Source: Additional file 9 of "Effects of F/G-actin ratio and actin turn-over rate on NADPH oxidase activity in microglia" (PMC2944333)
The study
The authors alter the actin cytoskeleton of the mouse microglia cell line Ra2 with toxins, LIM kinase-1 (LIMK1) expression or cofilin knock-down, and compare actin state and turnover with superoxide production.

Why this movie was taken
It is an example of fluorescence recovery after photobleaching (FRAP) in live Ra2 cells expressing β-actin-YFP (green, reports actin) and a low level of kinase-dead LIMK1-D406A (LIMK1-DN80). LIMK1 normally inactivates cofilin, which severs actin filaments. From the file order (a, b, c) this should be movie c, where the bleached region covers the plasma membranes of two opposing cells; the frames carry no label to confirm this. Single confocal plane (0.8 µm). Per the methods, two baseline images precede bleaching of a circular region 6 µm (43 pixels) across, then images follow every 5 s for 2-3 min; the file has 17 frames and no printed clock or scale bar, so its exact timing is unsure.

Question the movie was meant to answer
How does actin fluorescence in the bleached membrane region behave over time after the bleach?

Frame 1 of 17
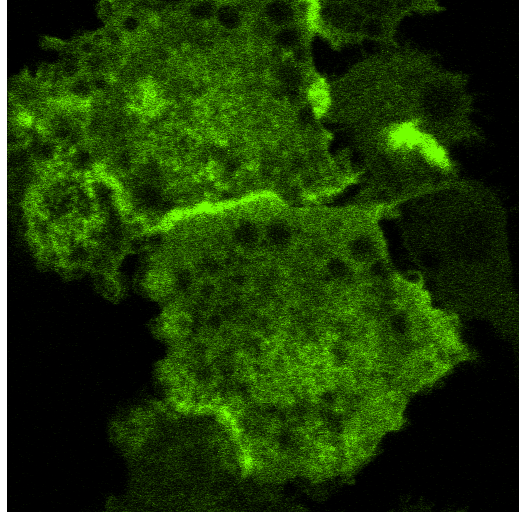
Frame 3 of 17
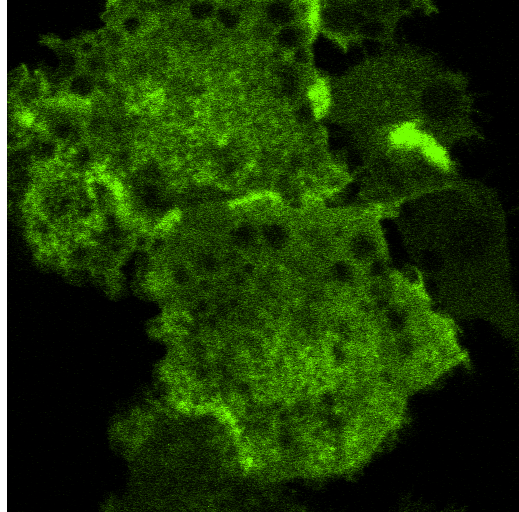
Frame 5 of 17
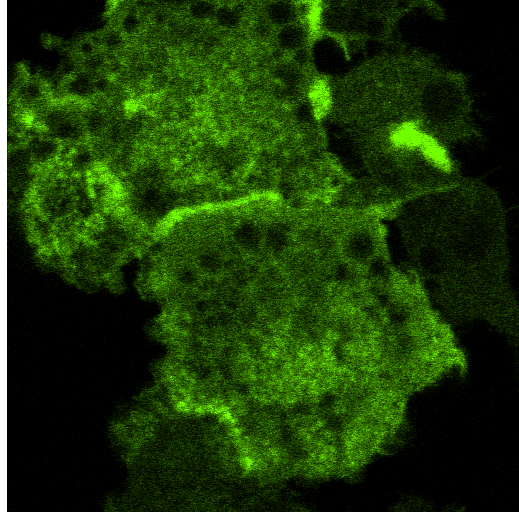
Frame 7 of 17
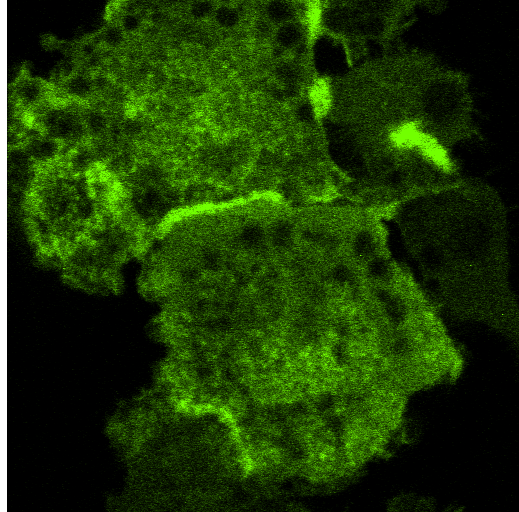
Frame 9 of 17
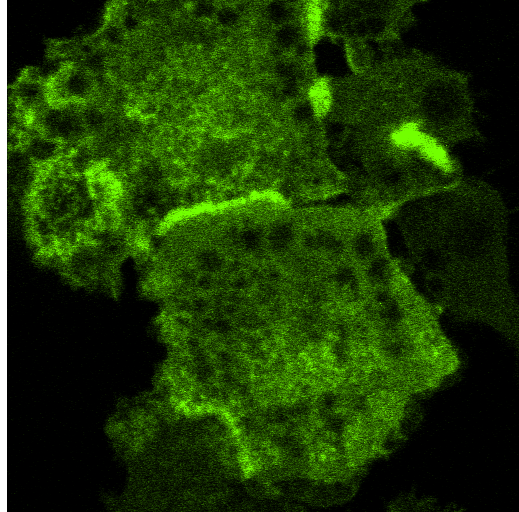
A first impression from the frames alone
A mottled actin lobe resolves into a persistent granular ring around an actin-poor centre. Seen: in frames 1-3 the lobe is diffusely speckled. From about frame 8 its rim becomes a brighter, beaded annulus around a darker interior that still holds fine dots, and the annulus persists to frame 17 without closing. Established: myeloid cells, including microglia, can arrange podosomes in rings or rosettes, whereas circular ruffles and macropinocytic cups usually contract or close. Inference: the beaded rim, dotted interior and persistence suggest a podosome rosette maturing, but a large open cup, a circular ruffle or a slow focal change toward the substrate is possible. It was not bleached, so its turnover is unknown.

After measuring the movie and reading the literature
A speckled actin ring grows more distinct
In one lobe at the edge of one mouse microglial cell, an already faint ring of actin speckles became clearer within about a minute and a half, as actin signal rose in its outer band and fell in its middle while the speckles stayed mostly in place; it may be a ring of adhesion sites (podosomes), but that was not tested.

What cannot be settled comes first. No adhesion marker, z-section or dot-level FRAP exists for this lobe, so calling it a podosome rosette is inference. The one mechanism I could test, new dots appearing outside while dots vanish inside, was not supported: the outer band has 20 dots early and 21 late, the middle 12 and 12, and most are the same dots (14 of 20, 9 of 12; about a third expected by chance).

What is seen, in 1 of 1 lobe in one cell, is a real and gradual change. A rounded lobe about 12 um wide at the upper cell's margin already has a faint ring in frames 1-3 (rim/centre about 1.6), which rises steadily to 2.67 at frame 17. The first reader's 'diffuse, then a ring from frame 8' is therefore right about the ending and too abrupt about the start. Signal falls 23% in the middle and rises 41% in the outer band; the outer gain occurs in 12 of 12 sectors and is paired with inner loss in 9 of 12. The size of the effect depends on where the centre is placed: with six centres the fold is 1.38-1.80, above the 99th percentile of 300 control probes in 5 of 6 but above their maximum in only 3 of 6. The dark centre does not close, but how much it grows depends on the threshold.

The dots are not noise and do not slide outward; a synthetic drift was recovered by the same method. Their spacing, density and contrast match the authors' podosomes in S8, yet ordinary mottling has a similar width and spacing.

A podosome ring gaining contrast in place is my best reading, about even odds. A local height change is the strongest rival: it explains unchanged dot counts, the fading diffuse interior, and the retracting lamella below. A closing cup is disfavoured, and blur alone would erase the dots seen early.

No forming ring appears in 2 of 2 other live movies: S7 has a steady belt, S8 a filled cluster. No wild-type or unbleached control exists, so neither the mutant nor the laser can be blamed.

The paper prints this movie's first eight frames in Fig 6A with the lobe unmarked; Fig 7 and both supplements add nothing on it. Microglial podosome rings are known from PMC3423073, and outward-extending osteoclast rings from PMC1779809. What remains new is a short live record of one ring-like array becoming clearer.

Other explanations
1. Local height or thickness change, about 28% (raised): the lobe centre thins or arches and its edge thickens. For: unchanged dot counts, diffuse interior signal falling with rising relative contrast, lower lamella spreading then retracting (72 to 101 to 41) as the lower rim brightens. Against: interior dots remain in focus; outer gain in 12 of 12 sectors, not only next to the retracting lamella. Can coexist with podosomes. 2. Open cup or circular dorsal ruffle, about 13%: for, ring next to a ruffling margin, no z data. Against: the hole widens, the rim is beaded and its texture does not travel. 3. Global focus change, about 4%: blurring the late ring to the early ratio needs sigma about 12 px and drops dot contrast to 0.007 against 0.18 observed early (in-plane model only); lower-cell texture is constant. 4. Separate small podosome-belted cell or contact with an unseen object, about 5%: the boundary to the upper cell is not resolved.

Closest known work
Nearest: PMC3423073 (opened, passages), rat microglia with a large lamellar F-actin ring of podosomes, the 'podonut', with talin and Arp2. Same: microglia, ring of sub-micron actin puncta in a marginal lobe. Differs: identity proven by markers there, not here; in the passages read, rings were stained in fixed cells or seen by phase contrast, not followed with an actin label. What is left as new is only a live ~96 s record of one such ring-like array gaining contrast. PMC3551664 (opened): same structure, lifetimes quoted 2-20 min. PMC1779809 (opened): osteoclast podosomes go from clusters to rings that extend outward. PMC5070766 (opened): sealing zones expand by outer assembly and inner disassembly; the intensity pattern here resembles it but dot counts do not support turnover of whole dots. PMC3457939 (opened): cofilin in osteoclast podosome belts, background only. PMC5765046 (opened): rosettes form de novo or by fission in Src fibroblasts; no fission seen here.

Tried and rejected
New dots outside and lost dots inside: not supported (20 to 21; 12 to 12; inner rim 11 to 7 but its detection is unreliable, 6 of 11 re-found in the next window). Switch at frame 8: rejected. 'Area doubles': withdrawn as threshold-dependent. Noise for interior dots: rejected. Outward sliding: not seen, positive control passed. Drift or global defocus alone: disfavoured. Vacuole as dark centre: unsettled; late interior median 54 is above lower-cell minima (33-40) but its darkest spots (about 26) are not. Spot size as proof of podosomes: rejected. Link to bleach or to the LIMK1 mutant: untestable here.

